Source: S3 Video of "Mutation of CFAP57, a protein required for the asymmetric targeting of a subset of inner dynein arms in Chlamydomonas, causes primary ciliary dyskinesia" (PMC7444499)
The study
The authors study CFAP57 in human airway cells and in the green alga Chlamydomonas, and ask what it does in motile cilia. In one part they use shRNA, delivered by lentivirus, to lower CFAP57 in primary human tracheobronchial epithelial cells (hTEC) grown at an air-liquid interface, and film the cilia.

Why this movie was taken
By its caption it is the control for that knockdown, hTEC transduced with a non-targeted shRNA, played at normal speed. The main text instead cites S3 and S4 as the silenced cells, so the treatment is not fully certain; the caption is followed here. It is a single greyscale transmitted-light view with no fluorescence shown. For waveform analysis, cells were lifted off their membranes and imaged directly on slides. The methods give 120 frames/s for hTEC beat-frequency videos and 200 frames/s (60x, DIC) for waveform videos; which applies here is not stated. No clock or scale bar is visible in the frames supplied.

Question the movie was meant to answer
How do the cilia on these cells move, and what is the shape of their beat?

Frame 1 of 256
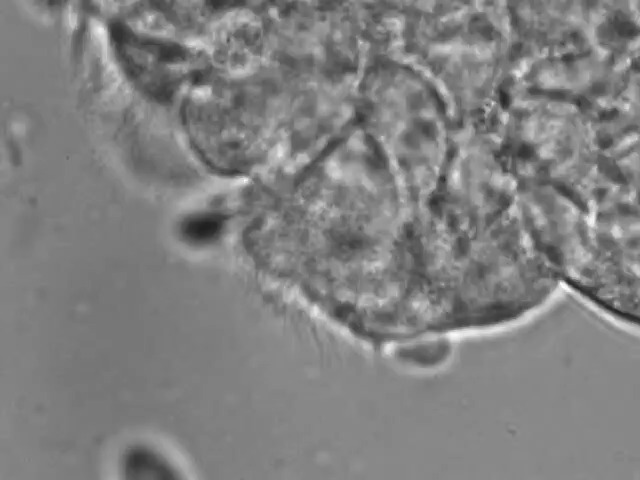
This is a sheet of human airway epithelium lifted off its membrane, so its free edge shows multiciliated cells in profile. Each such cell normally carries a couple of hundred motile cilia on its apical surface. Inside each cilium, dynein arms use ATP to slide the nine outer doublet microtubules past one another. Nexin links and basal anchoring turn that sliding into bending, and radial spokes and the central pair help regulate it. In intact airway, a fast effective stroke and a bent recovery stroke together propel mucus. Outer arms mostly set beat frequency and inner arms mostly set bend shape, so the experiment asks whether CFAP57, an axonemal protein, influences the waveform. By the caption these cells received non-targeted shRNA, so they should show the baseline beat, though the main text leaves the treatment uncertain.

The cells look cohesive, with rounded outlines and visible borders between neighbours. Fine, separate cilia project from the lower-left margin, while a hazier fringe on the upper-left cells is probably a dense ciliary tuft, blurred by motion or defocus. The smooth margin farther right shows no cilia and carries a small, bleb-like body; it may be a non-ciliated cell or a non-apical face. One frame cannot show whether the cilia are beating.

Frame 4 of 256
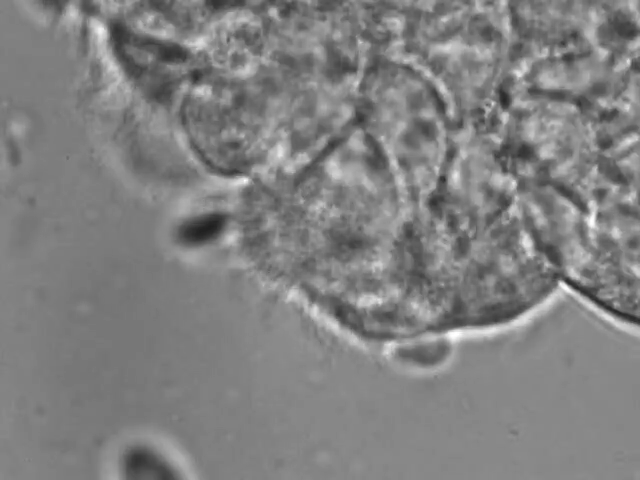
The cilia on the lower-left cells are beating: their shafts change angle and outline from one frame to the next while the cell borders and the bleb-like body stay put. The movement is therefore in the axonemes rather than drift of the whole sheet. At first many shafts stand out long and nearly straight. They then seem to lean along the margin toward the bleb, and by now form a shorter, blurred fringe. Farther up the same cell, the crisp edge gives way to fine texture, probably cilia sweeping across the line of sight.

This fits dynein-driven sliding, concentrated on one side of each axoneme and converted into a bend. The shortening could be real bending or cilia tilting out of focus, so I can't yet assign effective and recovery strokes. No full cycle is clear, and the uncertain frame rate rules out a frequency. The dark body beside the cilia tilts slightly, probably pushed by them or by the local flow.

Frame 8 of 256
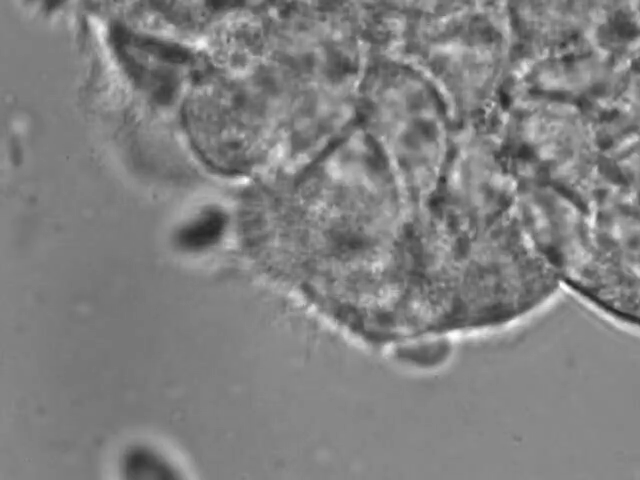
The cilia on the lower cell are swinging back out from the margin. The short, blurred fringe gives way over these frames to separate fine shafts projecting into the medium, much as they did at the start. Their reappearance makes a repeating bend-and-return more likely than a one-way deflection, and probably reflects dynein activity switching between opposite sides of the axoneme. Because cilia can also tilt back into focus, I still can't say which half is the effective stroke or claim a complete cycle.

Beside the dark body, fine parallel stripes become clearer across the cell's edge. They are probably cilia seen against the cell and lying in similar directions, as expected when neighbouring basal bodies share an orientation. The upper-left fringe also changes texture while the cell borders stay fixed, supporting motile cilia there too.

The dark body goes from a smooth oval to a broader, notched outline, its inner end rising toward the upper cell. It is probably being rolled by ciliary contact or flow, though deformation is possible.

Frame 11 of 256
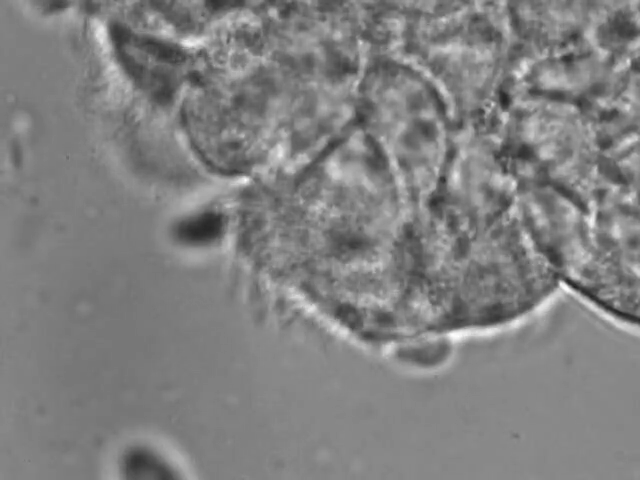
Cilia nearer the dark body are now swinging out beyond the lower cell's edge. The fringe first spreads along this margin, then longer shafts stand out in small groups, their tips pointing away from the body and toward the bare margin. The parallel stripes seen earlier across the cell face lose their regularity at the same time, so some of these may be the same cilia moving from over the cell into profile.

The shafts farther along, so clear three frames ago, are now less distinct. Neighbouring regions therefore seem to be at different phases of the beat. Such an offset could reflect metachrony, in which flow coupling staggers the axonemes' dynein-driven cycles, but tilting through focus could mimic it and I see no complete travelling wave. The grouped shafts suggest that close neighbours bend together.

The dark body tips back toward horizontal and loses its notch, which favours rocking by ciliary contact or flow over lasting deformation.

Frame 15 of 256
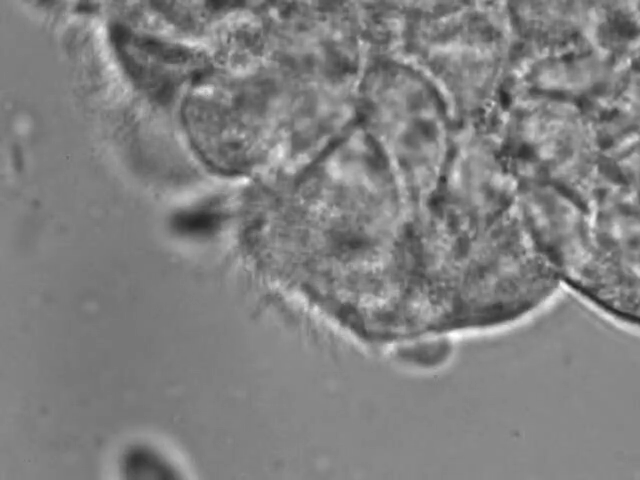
The cilia on the lower cell are swinging through another part of their beat, and the most visible shafts have moved along its edge. The long, grouped shafts beside the dark body blur and shorten over these frames, while fine shafts become clearer farther along, leaning toward the bleb. Neighbouring regions are therefore at different points of their beats. A travelling metachronal wave would do this, but so would two groups beating at their own rates, or tilting through focus, and I still can't follow one cilium from base to tip.

The upper-left tuft resolves into finer shafts, so its earlier haze was at least partly moving cilia. A bright patch inside the rounded upper cell's outer border, present at frame 1 and gone by frame 11, now returns while the border stays fixed; it is probably cilia gathering above or below that cell and refracting light. A similar spot comes and goes inside the smooth-edged cell beyond the bleb. That cell probably carries beating cilia across its face too, so its smooth edge need not mean it is non-ciliated.

The dark body's inner end draws into a taper toward the cell, probably as it rolls again under ciliary contact or flow.

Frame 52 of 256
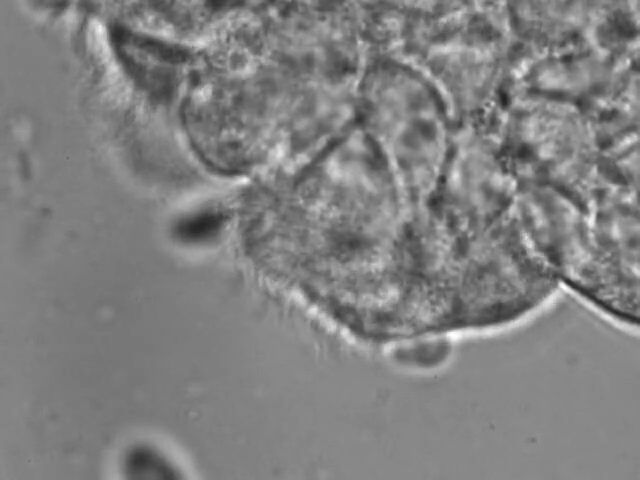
The cilia keep up a regular beat with no visible decline, and a full cycle can now be bracketed. The dark body levels, becomes notched as the stripes sharpen, then tilts and tapers again, returning to a similar pose after roughly 14 frames. That would be about 9 Hz at 120 frames/s or 14 Hz at 200, both plausible for human airway cilia. The companion movie is this same recording slowed tenfold, each frame lasting about one and a half screen frames, which favours 200 frames/s if it plays at the usual 30.

The fringe beside the bleb sweeps along the margin and back slightly faster, in 12 to 13 frames, so the body probably does not follow that part of the fringe. The bright patch in the rounded upper cell returns each time the body shifts toward that cell. This supports cilia moving above or below the cell, and suggests that they and whatever rocks the body share a rhythm.

The notched pose and stripes seen at frame 8 also recur, confirming repeated rocking over lasting deformation. The body is still beside the cell, so it is probably tethered or caught among cilia. Cell borders and bleb are unchanged: the axonemes cycle while the epithelium stays intact. Individual waveforms remain unresolved.

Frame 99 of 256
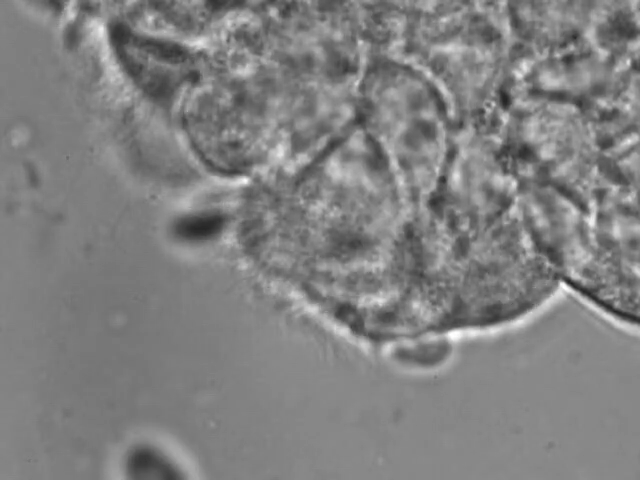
The cilia at the lower margin keep beating steadily, although the object beside them does not always show it. From about frame 53 to 72 the dark body rocks through only about half its earlier angle, then swings strongly again up to now. Throughout, the fringe beside the bleb goes on sweeping out and back about every 12 frames with little loss of motion. That steadiness, rather than the body, suggests the axonemes still have enough ATP and that dynein activity keeps switching.

In the latest cycle the body tilts, levels, tapers and begins to tilt again, with about 13 frames between swings, so it has slipped behind the bleb-side fringe over several beats. Different cilia probably rock it. The bright patch in the rounded upper cell still returns as the body levels, so these two keep step. Fluid coupling could explain that, as could one ciliary group moving both. The body's level-to-tilted swing is slightly quicker than its return, but because it is pushed passively it can't reveal the waveform of a single cilium.

The cell beyond the bleb keeps its smooth edge while texture cycles across its face, consistent with cilia there. Cell borders and bleb are unchanged, and the body stays beside the same cell, strengthening the case that it is tethered or trapped.

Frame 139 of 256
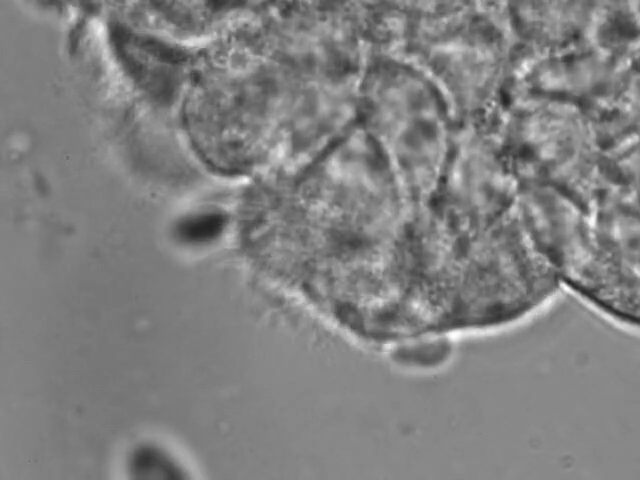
The lower cell's cilia are still beating, and so are those above the upper cell, but the dark body did not simply repeat its rocking. It stayed tilted from about frame 109 to 121, then steepened sharply, came partway back toward level by frame 132 and tilted a little again. Over the same frames the bright patch came and went about every 13 frames, and the fringe beside the bleb kept its faster, 12-frame sweep. The held pose is therefore probably a matter of how cilia grip or push the body, not of dynein stopping or ATP running out.

The patch still peaks within a few frames of the body's shift toward the upper cell, the same order seen many beats ago. Independent cells with slightly different rates should drift out of step, as the body and the bleb-side fringe do here. The lasting agreement of body and patch therefore favours fluid coupling, or one ciliary group producing both signals, over merely similar rates.

In the sharp swing the body tilts and levels over roughly equal times, which weakens my earlier hint of unequal strokes. Cell borders and bleb are unchanged, texture still cycles across the face of the cell beyond the bleb, and single waveforms remain unresolved.

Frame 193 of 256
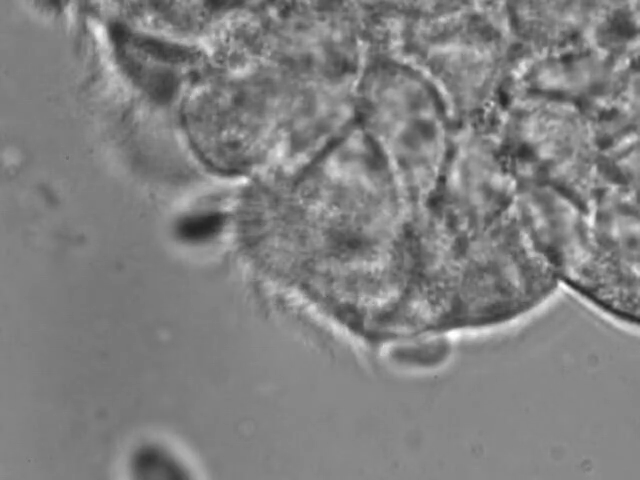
The lower margin's cilia kept beating while the dark body went through a quiet spell and recovered. Between about frames 139 and 165 the body rocked little; from about 166 it swung strongly again, in its latest cycle steepening, levelling and tilting back. The fringe moved as much in the quiet spell as after it, going from long shafts leaning toward the bleb to a short, indistinct fringe and back. The cilia there had not paused, and ATP supply and dynein switching show no sign of failing. More probably the body's contact with the cilia, or its orientation, changed.

The bright patch in the rounded upper cell also kept returning about every 13 frames through the quiet spell. In the latest beat it starts as a faint strip beside the outer border, then brightens and shifts inward before fading, as expected if a group of cilia sweeps across that cell. It appears while the body is still steep and is bright as the body levels. This preserved order fits coupling, though one ciliary group could produce both signals.

Cell borders and bleb are unchanged, and a bright spot still crosses the face of the smooth-edged cell beyond the bleb at a similar rate. A steady rhythm does not establish a normal bend shape, because I still cannot trace one cilium through its cycle.

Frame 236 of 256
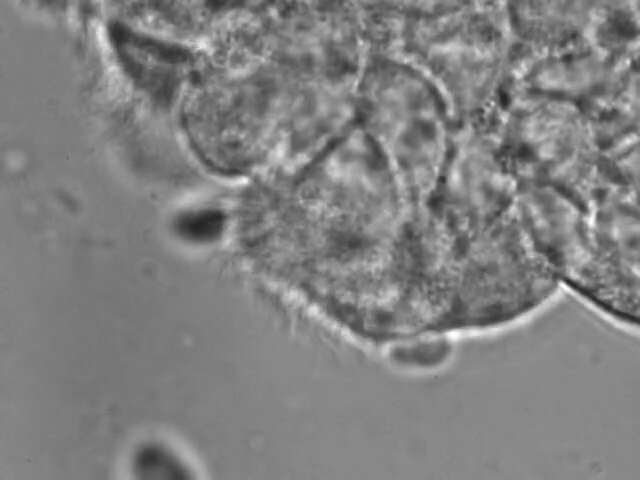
Cilia around the dark body are again rocking it strongly, after a weaker stretch between about frames 193 and 209, and it comes back close to an earlier pose every 12 to 13 frames. The lower cell's fringe keeps sweeping at its own pace, so nothing suggests that ATP supply or dynein switching is failing.

As the body levels, long curved shafts become visible on its bleb-facing side. They are lost as it tilts, when fine parallel shafts stand out on its other side, facing the rounded upper cell. Either one ciliary group swings past the body or two groups alternate around it; both make direct ciliary contact a likely cause of the rocking. The curvature fits bending shafts rather than rigid pivoting, but I can't tell which stroke it belongs to.

The bright patch again begins as a strip at the upper cell's border, peaks inward as the body levels, then gives way to a faint border strip. That suggests an out-and-back sweep, still in step with the body. The epithelium looks intact, though normal waveform remains unproven.

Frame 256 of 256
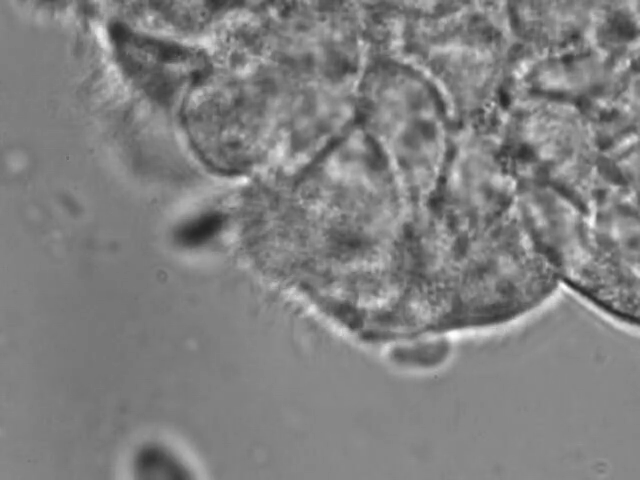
The lower margin's cilia are still beating as the movie ends, so dynein switching shows no sign of running down. The dark body, however, hardly rocks from about frame 241 to 253, staying nearly level, and then tilts abruptly to a steep pose in the last three frames. Because the fringe sweeps on throughout, and fine shafts still come and go around the body, the pause is more likely a change in how cilia press on it than a pause in their beat. A sudden tilt fits a trapped object being released or caught by a passing group, though the movie does not show which.

The upper cell's bright patch keeps cycling: a strip along the border at about frame 249 becomes a compact patch and then lengthens inward, close to its pose about 12 frames earlier. It persists as the body tilts and is a faint strip at the end, so its cilia still sweep when the body moves little.

At the lower margin, long shafts again give way to a shorter fringe, while cell borders and bleb stay fixed. The movie shows sustained motility in intact cells, steady within each group; whether each cilium bends normally remains unresolved.

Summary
Multiciliated airway cells bend their cilia through dynein-driven sliding of microtubule doublets, and the combined stroke normally moves fluid and mucus. Here cilia beat throughout the movie while cell borders and bleb stayed fixed. Beside the bleb the lower margin's fringe swept along the edge and back every 12.3 frames, about 19 beats between frames 10 and 245, with nearly constant motion. Its other end, nearer the dark body, beat every 13.9 frames. The two ends slipped by more than two cycles, so their early phase offset was not a fixed metachronal wave.

The dark body rocked strongly around frames 1–52, 75–100, 165–192 and 210–240, but little around 53–72, 139–165 and 241–253, and stayed tilted around 109–121. The cilia did not pause in those stretches: the fringe and the upper cell's bright patch kept cycling. Steady dynein switching, and enough ATP for it, are supported by the cilia themselves, not by the body.

The smooth-edged cell beyond the bleb also shows periodic motion across its face, about every 14 frames, so it is probably ciliated too.

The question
The movie answers this partly. Cilia swing repeatedly between long, projecting shafts and a shorter fringe, best seen in frames 1–15 and again before 193. Long curved shafts between 222 and 236 favour bending over rigid pivoting. The slowed companion movie is this same recording, and its frame repeats fit 200 frames/s if it plays at 30. Then the main groups beat at about 14–16 Hz; at 120 frames/s it would be 9–10 Hz.

The beat shape remains unresolved: I could not trace one cilium from base to tip. Beside the bleb, sweeps toward the body and back took about equal times, so effective and recovery strokes could not be separated. These frames alone say nothing about CFAP57's effect.

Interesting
1. Neighbouring groups beat at different rates: about 12 to 14 frames per beat along the lower margin, about 16 over much of the upper cell, and about 21 in the upper-left tuft. In the zebrafish nose, beat frequency also forms patches that match individual cells (PMC9940908). Confidence in the differences is moderate to high. Marking single cells would show whether each patch is one cell.

2. The upper cell's bright patch and the body's side-to-side shifts stayed in step all movie, about every 13 frames, while the fringe beside the body drifted away from both. Hydrodynamic coupling or one ciliary group producing both signals would explain this. Confidence is high for the locking, low for the cause. Focal stacks, and altered medium viscosity, would test it.

3. Free particles drifted unevenly: one off the upper-left tuft moved toward the lower cell several times farther than the distant dark body, while the cells stayed put. Local ciliary flow fits better than uniform slide drift, but particle depth is unknown; confidence is low. Bead tracking before and after arresting cilia would decide.

